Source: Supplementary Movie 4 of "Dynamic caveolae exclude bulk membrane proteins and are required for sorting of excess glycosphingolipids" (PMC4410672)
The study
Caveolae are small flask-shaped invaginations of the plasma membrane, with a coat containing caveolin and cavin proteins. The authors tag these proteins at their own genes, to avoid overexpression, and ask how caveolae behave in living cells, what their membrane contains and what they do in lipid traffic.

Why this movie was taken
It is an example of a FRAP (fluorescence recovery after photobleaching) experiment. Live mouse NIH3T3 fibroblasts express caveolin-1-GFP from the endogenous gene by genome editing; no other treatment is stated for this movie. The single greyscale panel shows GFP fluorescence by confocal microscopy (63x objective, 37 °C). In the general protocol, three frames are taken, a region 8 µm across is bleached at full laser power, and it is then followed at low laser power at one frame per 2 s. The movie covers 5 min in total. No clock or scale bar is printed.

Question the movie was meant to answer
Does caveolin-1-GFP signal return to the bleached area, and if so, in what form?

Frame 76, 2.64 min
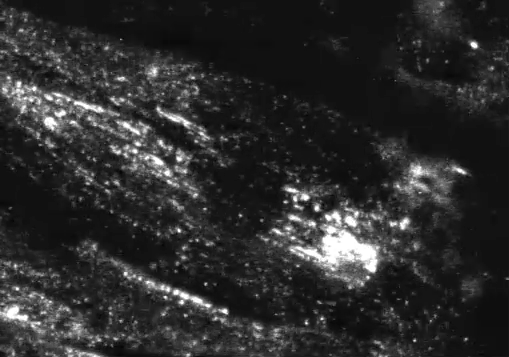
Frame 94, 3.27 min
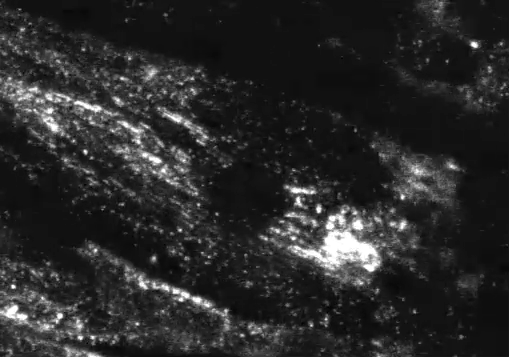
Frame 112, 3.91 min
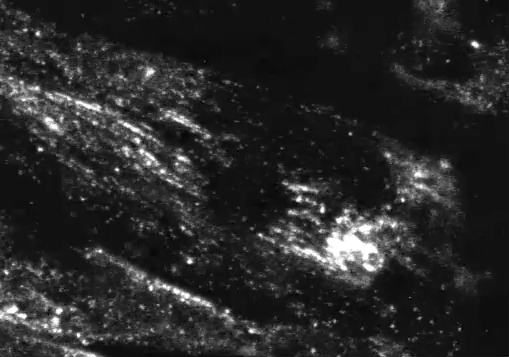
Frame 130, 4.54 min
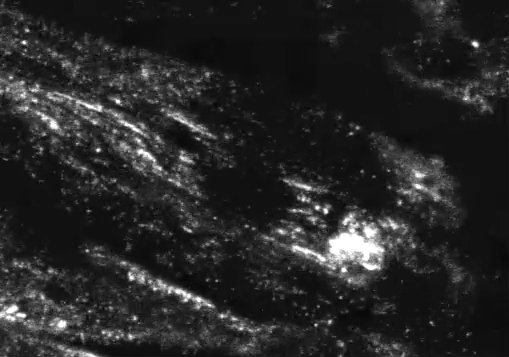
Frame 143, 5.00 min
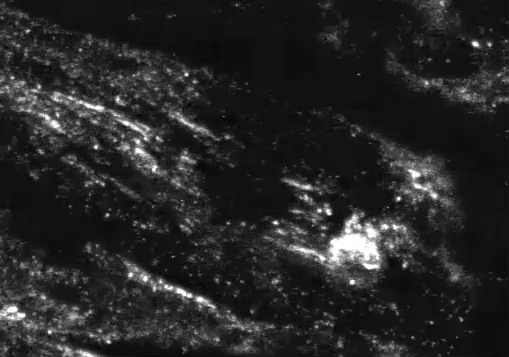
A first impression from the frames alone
Caveolin re-entry is one-sided and comes from the sparse flank, not from the densest supply. Seen: by 4.26-5.00 min puncta occupy the former circle along the side facing the neighbour, so the dark zone looks flattened there. The bright bars facing the mass still end at the border, although that rim holds far more caveolin. Inference: entry seems to depend on the mobile fraction and not on local amount. Caveolae in sparse membrane may be free to slide, while streak-bound ones are tethered. Local membrane flow or cortical shift on that flank is an alternative, since the bleached membrane itself could be moving.

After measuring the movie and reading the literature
One streak-end packet explains much late re-entry
In one cell, the lower edge of a laser-erased circle of caveolin signal refilled most by 4-5 minutes, but much of that refill looks like a single bright packet from the end of a caveolin-rich streak, and an even sparser edge stayed empty, so sparseness does not explain where recovery occurs.

First, the limits: this is one bleached circle in one cell. The paper offers no second FRAP movie, and the tests that would settle cause (more cells, actin label, a membrane marker) cannot be run here.

The circle stays almost empty for five minutes, with 2-4% of pre-bleach signal back, uncorrected for imaging loss. The first reader is right that the return is lopsided late on. The lower border, facing the neighbouring cell, flattens by frames 118-143 and its inner rim rises from 1 to 22 grey levels.

The rest does not hold. If sparse membrane let caveolae in, the upper rim, which is sparser, should fill; it gains nothing. The dense side is not silent either: the first arrivals, at frames 34-60, are at the mass-facing lower-right rim. Entry rises with the signal outside (rho 0.44-0.74 in five windows, two of them not significant at 0.05).

Entry comes in steps. Of 4 found around the rim, all lie between bottom and lower-right, so I do not say the side is random; I cannot say why this arc is favoured. One of the 4 could be followed. A streak tip outside the circle at frames 113-117 gives way to a bright spot just inside at 118, which by 119 has joined a punctum waiting there since frame 107. The tip loses about as much as the inside gains (-2,873 and +3,186), and no swap of this size occurs in 3,579 overlapping windows elsewhere. The patch around it carries 77% of the lower sector's late gain from 55% of its area.

Several measurements go against a tidy packet story. The tip had brightened just before, so its net loss from the earlier level is small. The rest of the lower sector also doubled, faintly. Other bright streak ends, on the right-hand rim, produced no step. And identity across a 2 s step is inferred, not seen.

Flow of the whole flank is unlikely as main cause: patches below the border do not move up, and an injected shift is recovered. The cell does deform; bars at the right recede about 1 µm and dim, so their rim is moving.

The paper's own account, recovery by moving vesicular structures, covers most of this. It averages whole circles, so the side is not reported. Caveolin vesicles that pause and run along actin are published (PMC8800513; PMC8076160). What is left as new is one apparent shedding of a packet from a streak end.

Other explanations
(1) Caveolae in sparse membrane slide freely, streak-bound ones are tethered (first reader). For: faint puncta appear along the lower rim (2.5-3.0 per frame late, 0.04 early); the right-hand streak ends gave no steps. Against: sparser upper rim gains nothing; entry correlates positively with outside signal; one streak end seems to shed the biggest packet. Likelihood 0.1. 
(2) Local membrane flow or cortical shift carries unbleached membrane in. For: right-hand patches move 7-19 px, bars recede about 1 µm, the bar's lower edge shifts up about 5 px. Against: lower-flank patches do not move up. May contribute to the faint part. Likelihood 0.15. 
(3) Focus change: the tip brightening at frames 111-114 could be this; but bars in the same frames stay near 106-109 thousand and no swap occurs elsewhere. Likelihood 0.06. 
(4) Codec or display artefact: refresh-like jumps about every 15 frames and 2.2% falling to 0.5% saturation; the event spans frames 113-119, before the 120-121 refresh, and persists to 130. Likelihood 0.04.

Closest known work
Nearest: PMC4410672 (source, opened): same movie, recovery by moving vesicular structures. Left as new: where on the rim entry occurs, and one packet apparently from a streak end. 
PMC8800513 (opened): CAV-1-mEGFP vesicles 'dwell' or 'go and dwell', one travelling about 4 µm along actin in 12 s, then stopping. Same: pause, run, stop. Different: actin imaged, overexpressed tag, no bleached-edge geometry. 
PMC8076160 (opened): in U2OS cells caveolin vesicles slide along actin and join retrograde flow; FRAP slower without contractile bundles. Same: motility linked to actin bundles. Different: no entry by side. 
PMC7939723 (review, opened): caveolae can move laterally, most are immobile, filamin A links caveolin-1 to actin. Different: no such data. 
PMC9929934, PMC11509677 (search lists only, not opened).

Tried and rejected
Whole-frame drift: about 1 px. Upward flow of the lower flank: not found; injected shift recovered. Sparse-flank rule: fails at the upper rim. Inverse dependence on local amount: correlation is positive. Purely diffuse ingress: not the main term, though a fainter part remains. Codec refresh: event precedes it. Chance brightness swap: 0 of 3,579 overlapping windows elsewhere. Side purely random: not claimed, since 4 of 4 steps share one arc. Counts of faint puncta not used as decisive: 3.9 weak hits per frame in a 3,600 px region chosen as cell-free.

